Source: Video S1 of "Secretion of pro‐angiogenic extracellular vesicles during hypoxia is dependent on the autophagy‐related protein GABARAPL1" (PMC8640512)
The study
The authors work with human tumour cell lines (HT29 colorectal, U87 glioblastoma, MCF7 breast) and ask what GABARAPL1, a member of the LC3/GABARAP family of autophagy-related proteins, does in cells exposed to low oxygen.

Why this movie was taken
To follow the distribution and localisation of GABARAPL1 in living cells in the hypoxia part of the study. GABARAPL1 is fused to the red fluorescent protein mCherry, so bright signal reports where the tagged protein is. The movie is a single greyscale panel with no labels, clock or scale bar. The cell line, the oxygen level and duration during filming, the microscope, the frame interval and the scale are not stated for this movie. It has 41 frames. No untagged or normal-oxygen control is shown alongside.

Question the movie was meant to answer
Where is tagged GABARAPL1 in the living cell, and does its distribution change over time, and if so how?

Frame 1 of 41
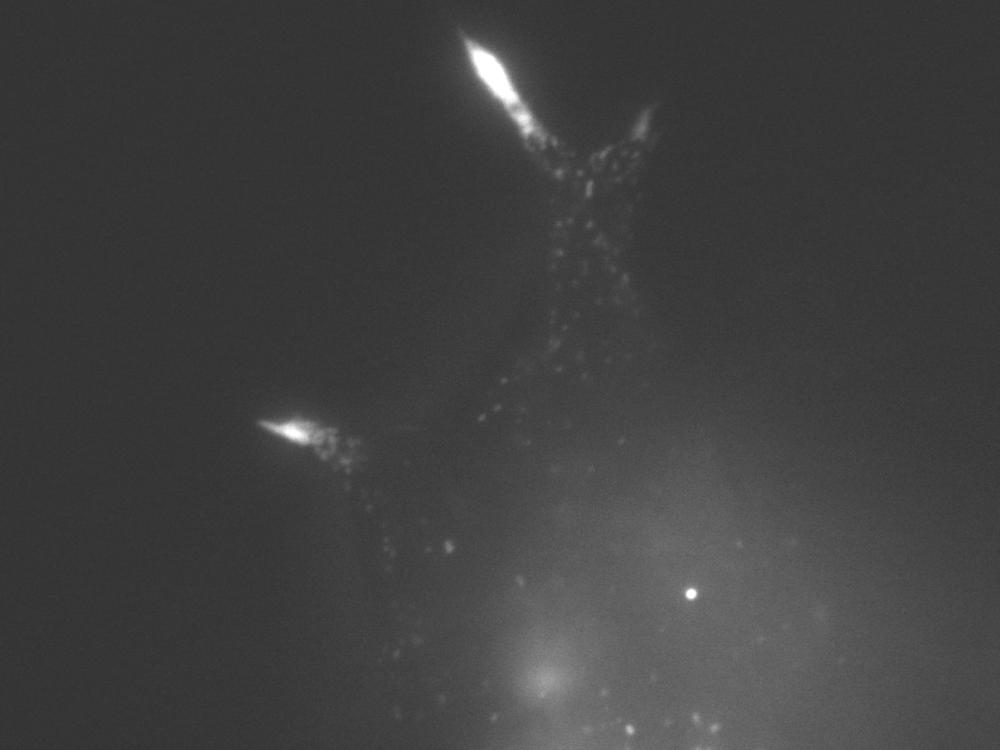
A living tumour cell is carrying GABARAPL1 on many small vesicles and has concentrated it at the tips of its protrusions. Cells in this family of pathways make GABARAPL1 as a soluble protein, then attach it to lipid on membranes, classically on autophagosomes but also on some endosomal and lysosomal compartments. There it recruits cargo and the adaptors that link vesicles to microtubule motors and fusion machinery. Kinesins generally carry such vesicles outward and dynein brings them back, so their position reflects the balance between transport, tethering and fusion.

Here mCherry-GABARAPL1 forms discrete puncta strung along the processes, with two intensely bright, tapering tips and a fainter third. At the inner edge of each bright tip the signal breaks up into separate or ring-like spots, which suggests crowded vesicles rather than only soluble protein, though the cores are too bright to resolve. The broad haze probably comes from the thicker, out-of-focus cell body; its nucleus and outline cannot be made out.

mCherry survives acid, so the puncta could be autophagosomes, endosomes or lysosomes. One frame cannot show direction: the movie will test whether vesicles feed the tips, leave them or stay. Without a normal-oxygen control, this pattern cannot be attributed to hypoxia.

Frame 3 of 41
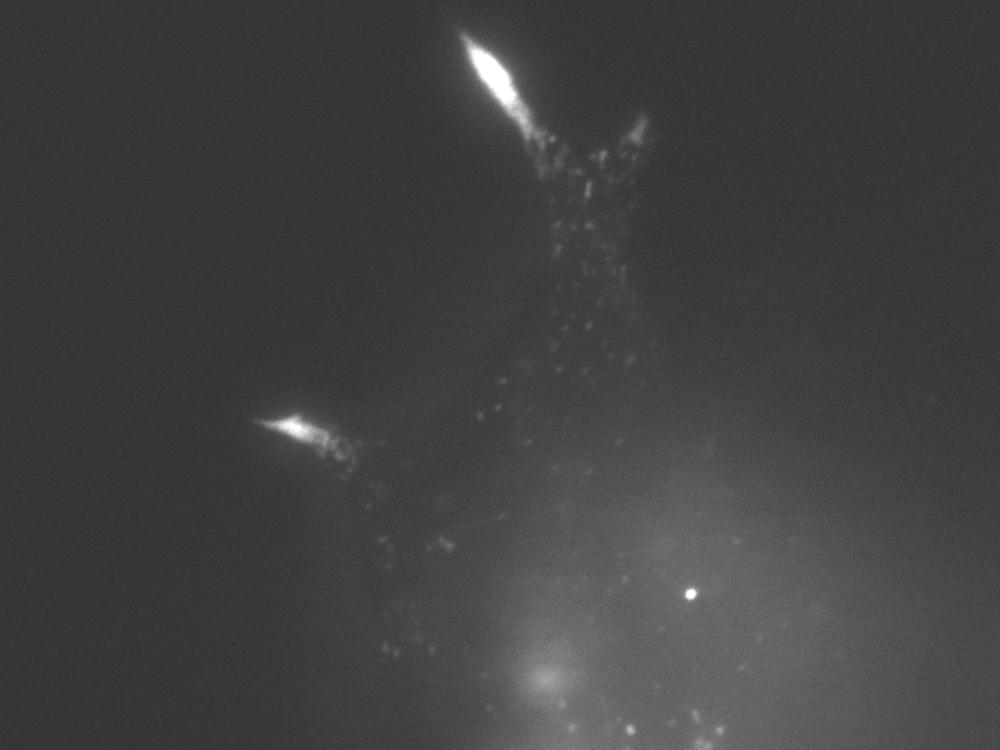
The cell is holding its GABARAPL1 stores at the tips while part of the vesicle population moves behind them. Both bright tips persist. At their inner edges, spots that were separate or ring-like are now packed into more continuous signal, and new puncta sit at the base of the brightest tip. Vesicles are rearranging there, but overlap or a small focus change could also blur them together, so this does not yet show net delivery.

The puncta appear to fall into two groups. A short rod near the fork and three spots along the edge between the processes barely move, as if tethered or paused. Many others in the broad process change position too much to be matched between frames. Thin streaks near the left process, one ending in a spot, probably are vesicles running along microtubules during the exposure, or membrane tubules. Their direction cannot be read.

The faint third tip has become shorter and blunter, through slight retraction or redistribution of its vesicles.

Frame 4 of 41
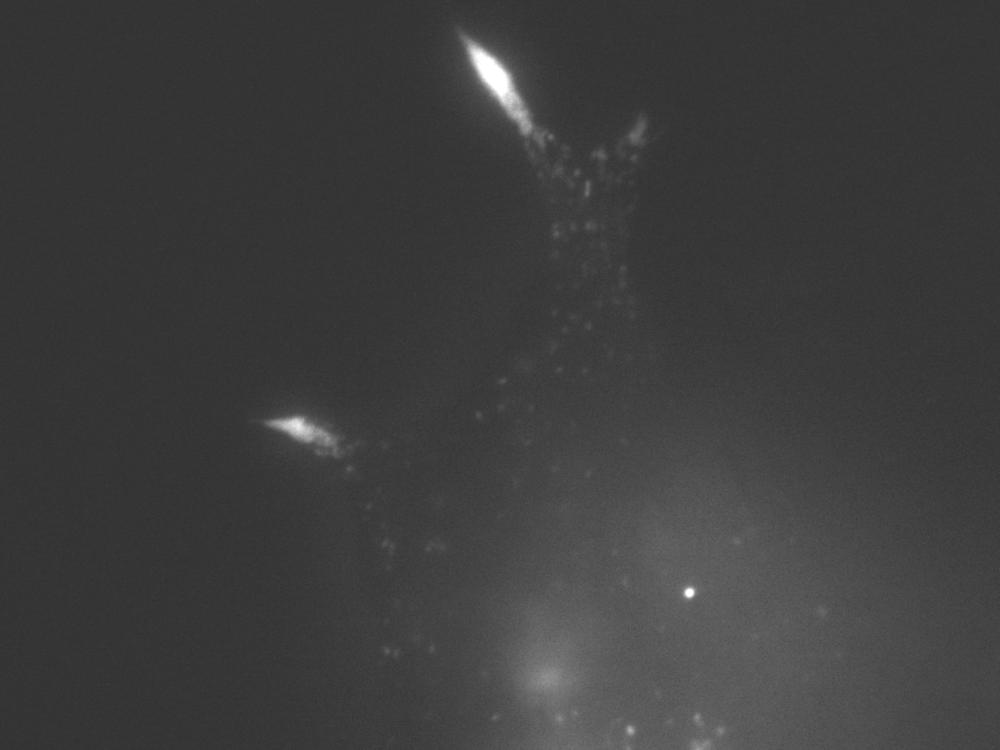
The cell keeps its GABARAPL1 distribution polarised while individual vesicles continue to shuffle behind the tips. Both bright tips hold their place and shape, so any arrivals and departures there are too small to see at this interval. The whole field dims by nearly a fifth in this frame, tips, haze and puncta alike, so the illumination probably fell and fading alone is not loss of GABARAPL1.

The two thin streaks near the left process have gone, which fits brief vesicle runs or short-lived membrane tubules, though such faint signal could also be lost to the dimming or a slight focus shift.

The rod near the fork is still in place, but of the three edge spots I called nearly stationary, only two remain clear. The middle one has lost about half its contrast, far more than its neighbours, so that vesicle probably moved or left focus.

Over the cell body, one compact, very bright spot barely shifts while faint puncta around it come and go. It could be a tethered, large autophagic or lysosomal compartment, or a protein aggregate. Net traffic toward or away from the tips is still unresolved.

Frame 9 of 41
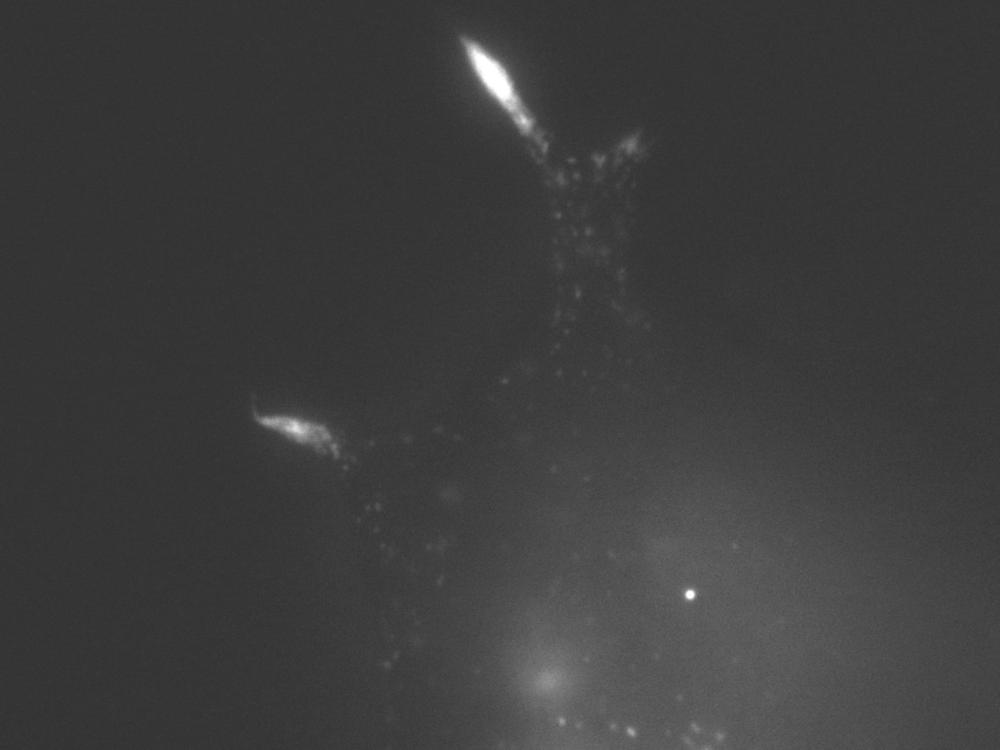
The cell is remodelling the ends of its processes while keeping GABARAPL1 concentrated there. The left tip now ends in a fine, hooked extension, and its bright core is less compact. That could be a thin protrusion, a retraction fibre or a bending tip; it is clear only in this latest frame, so growth is not established. The faint third tip draws inward and broadens without losing signal, supporting the modest retraction suspected earlier. The brightest tip stays full, with vesicles trailing from its base.

The fork rod, which I read as possibly tethered, was only paused: it lasted a few frames, gave way to a brief curved structure, then separate spots. Probably a vesicle or tubule moved or broke up there, though overlapping vesicles could look the same.

Traffic picks up along the cell edge leading to the left tip. Of the three edge spots, the one farthest from that tip stays put and the middle one fades from view, while the nearest appears to leave its pause and shift toward the tip. A second punctum beside it steps outward and then back. By the latest frame several puncta line this edge, which suggests a shared track carrying both pauses and short runs in either direction. The spots are too alike to follow all the way, so net direction remains unresolved.

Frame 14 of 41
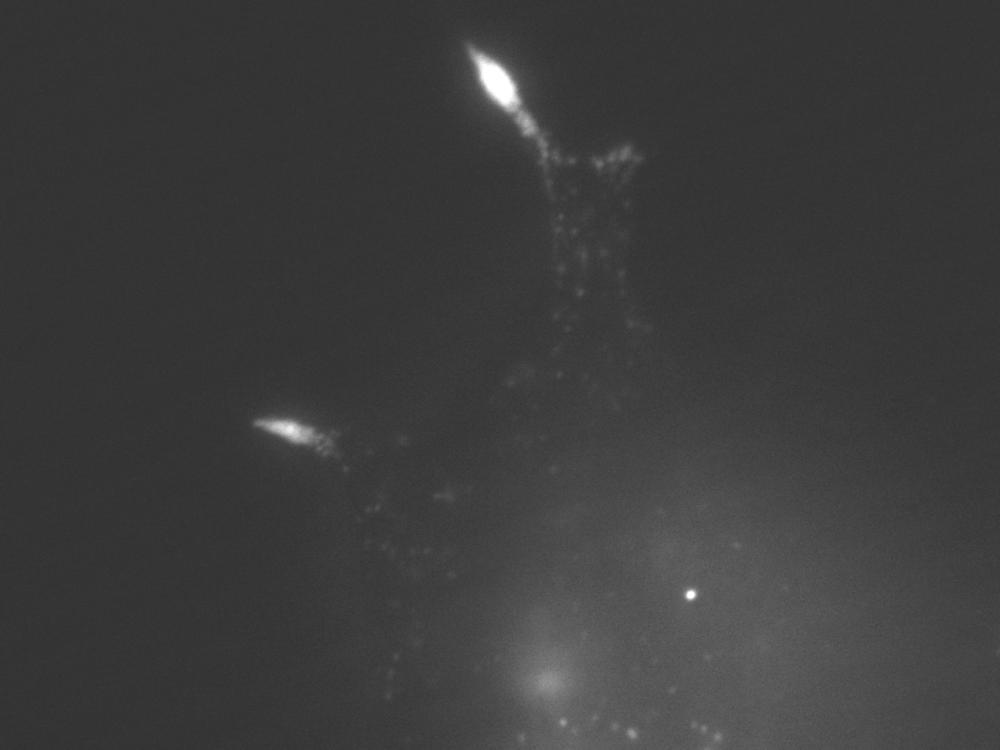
The cell is reshaping its GABARAPL1-rich endings without emptying them. In the brightest process, the core becomes shorter and broader, its point draws back slightly, and the neck behind it narrows. This fits mild retraction with vesicles packed into a bulge; a focus change could contribute, and it is no proof of net delivery.

At the base of this tip, scattered puncta give way to a thin, nearly continuous line along the process edge, clearest in the latest frame. It is probably a file of vesicles on a marginal track, or a membrane tubule. Other puncta line the front margin toward the faint third tip, which is flatter, as though that edge is being pulled taut.

The left tip's hook fades within a few frames and the tip straightens, so it was a transient extension or bend rather than sustained growth.

Several puncta in the broad process barely move. The very bright cell-body spot is almost as still, except that it steps deeper into the cell for one frame and is back by the next, while puncta near it do not follow. That fits a tethered body tugged briefly by a motor, or a failed run. Net transport direction is still unresolved.

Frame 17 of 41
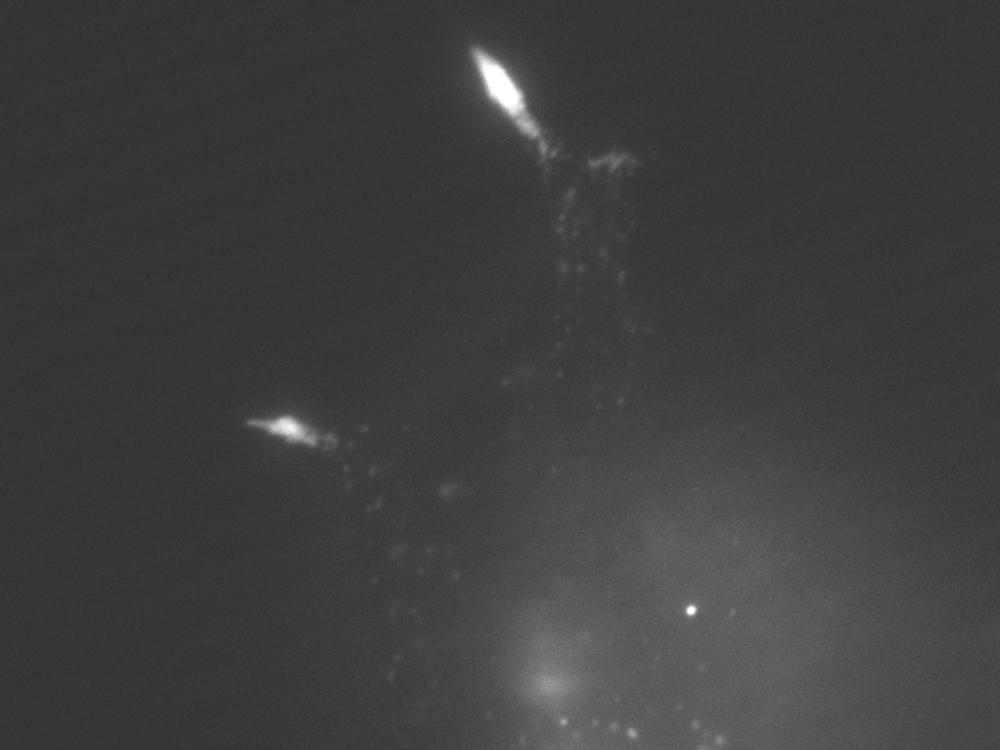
The cell keeps its GABARAPL1 pools at the tips while individual vesicles make short, independent moves. One punctum behind the left tip can be matched across successive frames as it steps toward the tip, with another appearing behind it. This is the clearest sign so far of outward, probably kinesin-driven traffic, but one vesicle does not establish net delivery.

The bright cell-body spot, which I called tethered, holds still and then jumps deeper into the cell, looking slightly elongated as it moves. It goes farther than in its earlier excursion and this time stays there. Nearby puncta stay put, so this is real movement; a motor run fits better than permanent anchoring.

The thin line at the base of the brightest tip shrinks and disappears while the neck there fills with more continuous signal. That suggests a transient vesicle file or tubule, possibly drawn into the neck, though focus and a slightly brighter field could contribute. The third tip's beads merge into a wavy band, through crowding or blur. The left tip regains a fine point ahead of a rounder bulge, so its end is still flexing.

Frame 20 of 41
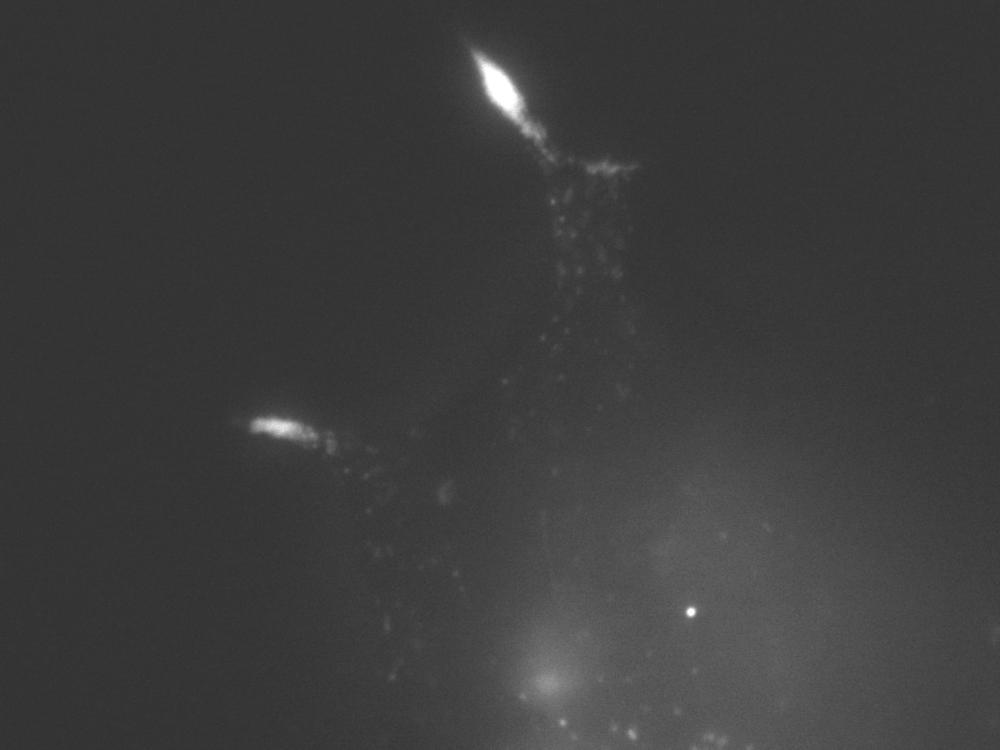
The cell shifts GABARAPL1-bearing material forward within the left tip. The rounded bulge spreads into the fine point over successive frames, leaving a blunt, evenly filled rod whose bright end barely moves. The end is therefore being filled rather than extended, probably as crowded vesicles slide outward or the process widens around them. A bending tip could add to this, and a local shift is not evidence of net delivery from the cell body.

The third tip does the opposite: its wavy band flattens into a straight line and draws slightly inward, which strengthens the case for slow retraction of a taut margin, with vesicles held along it.

The brightest tip keeps its core, while its neck becomes beaded again, so the continuous signal there was probably a temporary crowding of vesicles. Along the edge below it, a punctum becomes clearer and then holds still, and a neighbouring pair stays put throughout. The bright cell-body spot also stays nearly still after its jump, which fits intermittent runs separated by pauses.

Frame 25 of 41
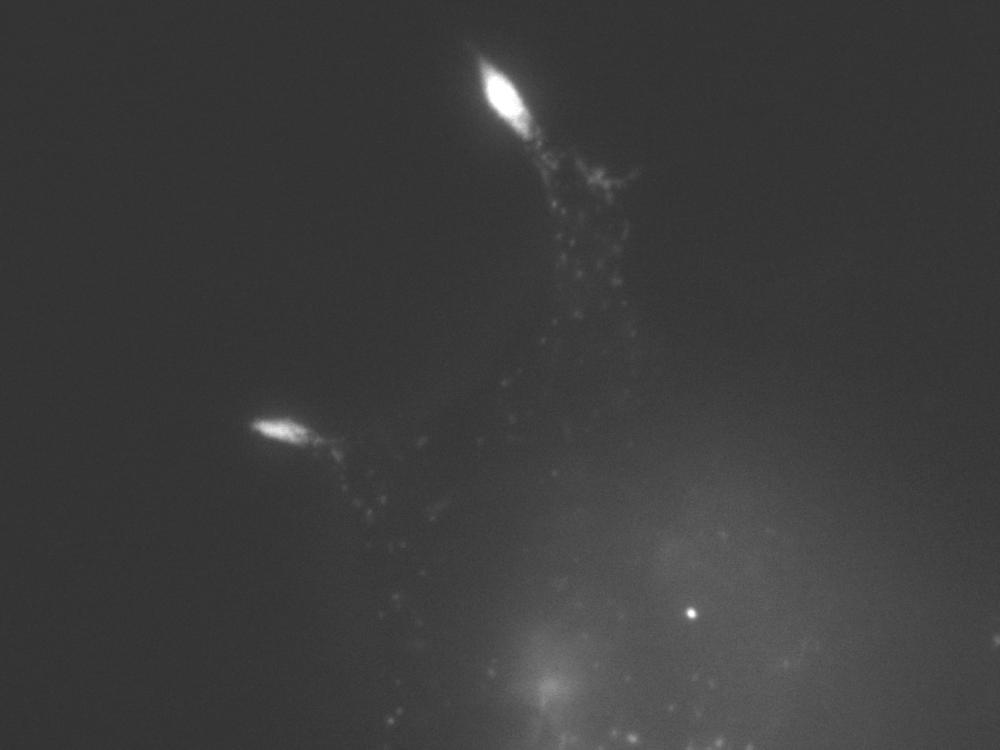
The cell is drawing two neighbouring endings inward while keeping their GABARAPL1 stores. The third tip changes most: over successive frames its straight band sags and kinks into a branched shape with short side arms. A margin pulled evenly taut no longer explains this. The edge is probably buckling as it retracts, carrying clustered vesicles or tubules with it, though vesicles leaving the band inward could contribute.

The brightest tip's point draws back again as its core extends into the formerly beaded neck. That fits mild retraction repacking material already there, and it cannot be read as new delivery. Just behind, a thin line links the neck to the edge puncta, so the marginal file or tubule seen earlier has re-formed while two of those puncta hold still.

The left tip's blunt rod tapers again, so its forward filling was temporary. Puncta line up more clearly behind it, but their net direction remains unresolved.

The bright cell-body spot pauses for most of the interval but makes another one-frame excursion deeper into the cell, elongated along its path, and returns to its place while its neighbours hold still. Its pauses are therefore probably tethered or contested rather than idle.

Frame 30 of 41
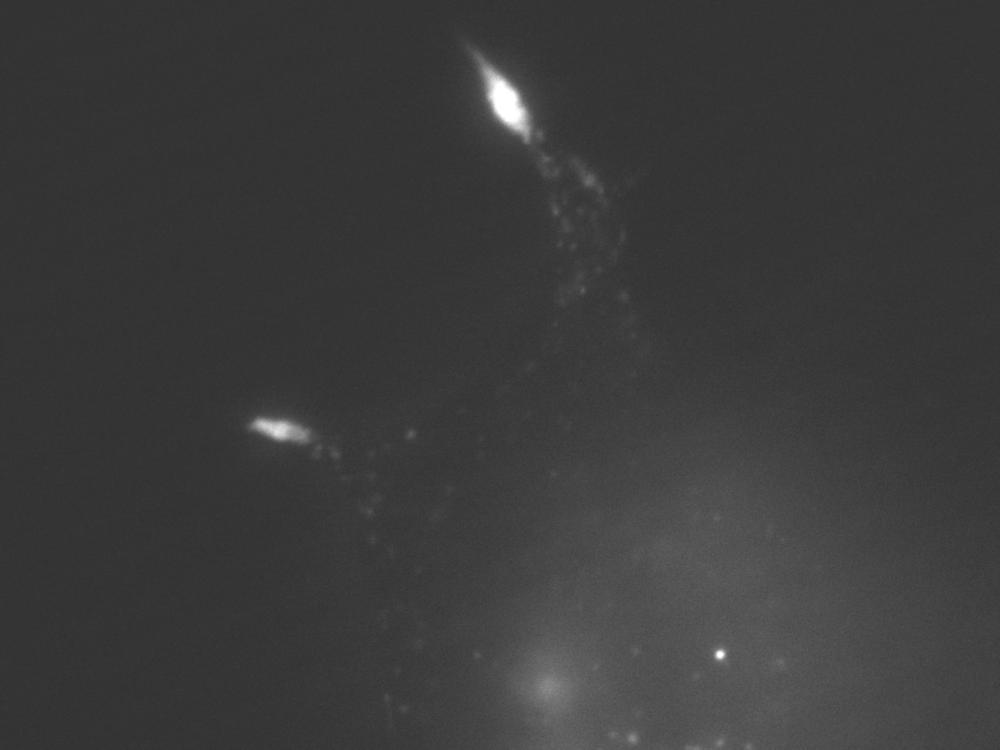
The cell is moving its compact, very bright GABARAPL1 body deeper into the cell, away from the tips. This body shifts the same way in every frame, in small steps and then a larger one, while puncta near it hold their place, so whole-cell drift cannot explain it. Dynein-driven transport is a reasonable guess, though local cytoplasmic flow could also carry it. The paused phase in my last note has ended, and one body moving inward does not set the direction of the whole vesicle population.

The brightest tip reverses its recent shortening: GABARAPL1 signal runs out into a longer, clearer point while the core sits slightly further back and narrower. This probably spreads existing material into a fine protrusion, since nothing visibly feeds it from behind; the thin line at its base has broken into puncta.

The third tip's side arms fade, leaving an oblique strand, so its branching was temporary. Some vesicles may have dispersed or left focus. The left tip becomes blunter without emptying.

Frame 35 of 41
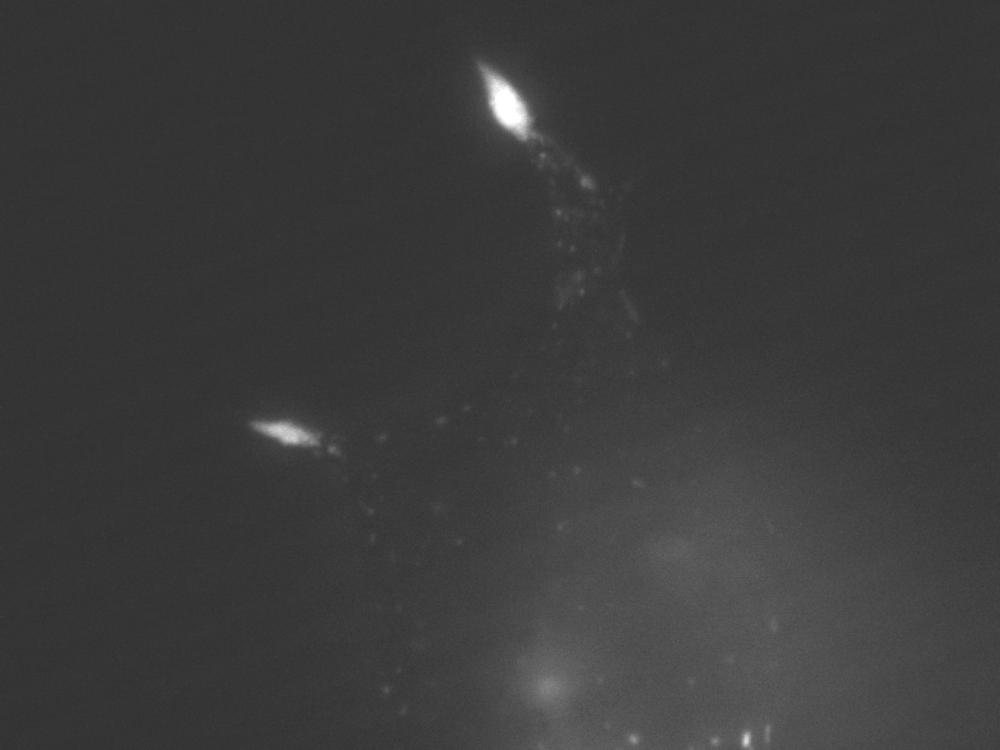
The cell carries its very bright GABARAPL1 body still deeper, in a stop-and-go pattern: two small steps, one long jump, then slower movement, with the direction kept throughout. A punctum nearby stays put, and the body looks stretched along its path at times, both in keeping with motor runs broken by pauses. Dynein is the probable motor, though flow remains possible.

Vesicles behind the left tip move both ways. A bright punctum that had been holding near the tip stretches and steps back toward the cell body over the last few frames, probably an inward run. Along the same edge, a faint punctum steps toward the tip early in the interval. Both matches are likely rather than certain, and they argue against one-way feeding of the store.

The brightest tip steadily withdraws its fine point while its core broadens, so that extension was transient and its contents were probably repacked. Behind it, the third tip's oblique strand condenses into a compact spot, and a thin line again reaches from the neck to it. Lower along this edge, one structure alternates between spot and short rod, fitting a tubule changing shape or a vesicle in brief runs. The left tip tapers again without emptying.

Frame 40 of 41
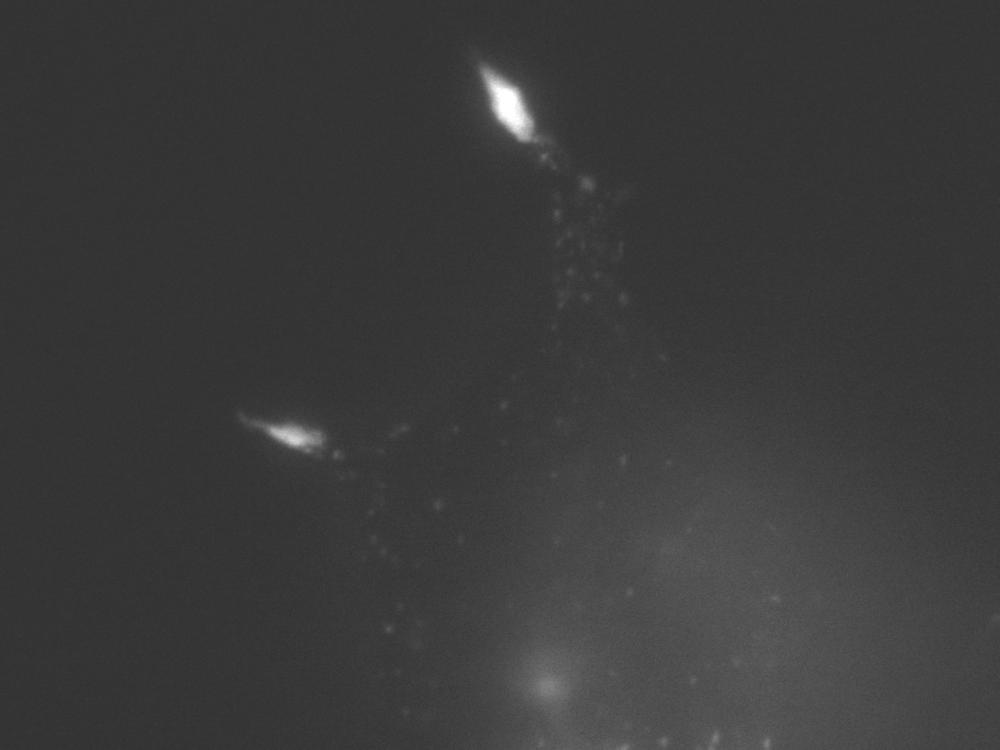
The cell ends the movie much as it began, with GABARAPL1 concentrated at the same two tips while their shapes and the vesicles behind them keep changing. In the left tip, material spreads into a fine, hooked extension over the last few frames as the core slips slightly backward. This resembles the earlier transient hook and suggests repeated flexing or probing of the end, fed by material already there. The brightest tip keeps its core and point.

Behind it, the line to the third tip's compact spot fades while the spot holds still, so that link is again short-lived. The edge rod rounds into a spot, and the cluster in the broad process resolves into separate puncta, probably vesicles spreading out.

Between the processes, one of two neighbouring puncta pauses, then appears to step toward the left tip, elongated, while the other stays. That fits another outward motor run, if the match is right. The very bright body vanishes at the field's edge, probably carried out of view. Traffic is therefore mixed, and net delivery remains undetermined.

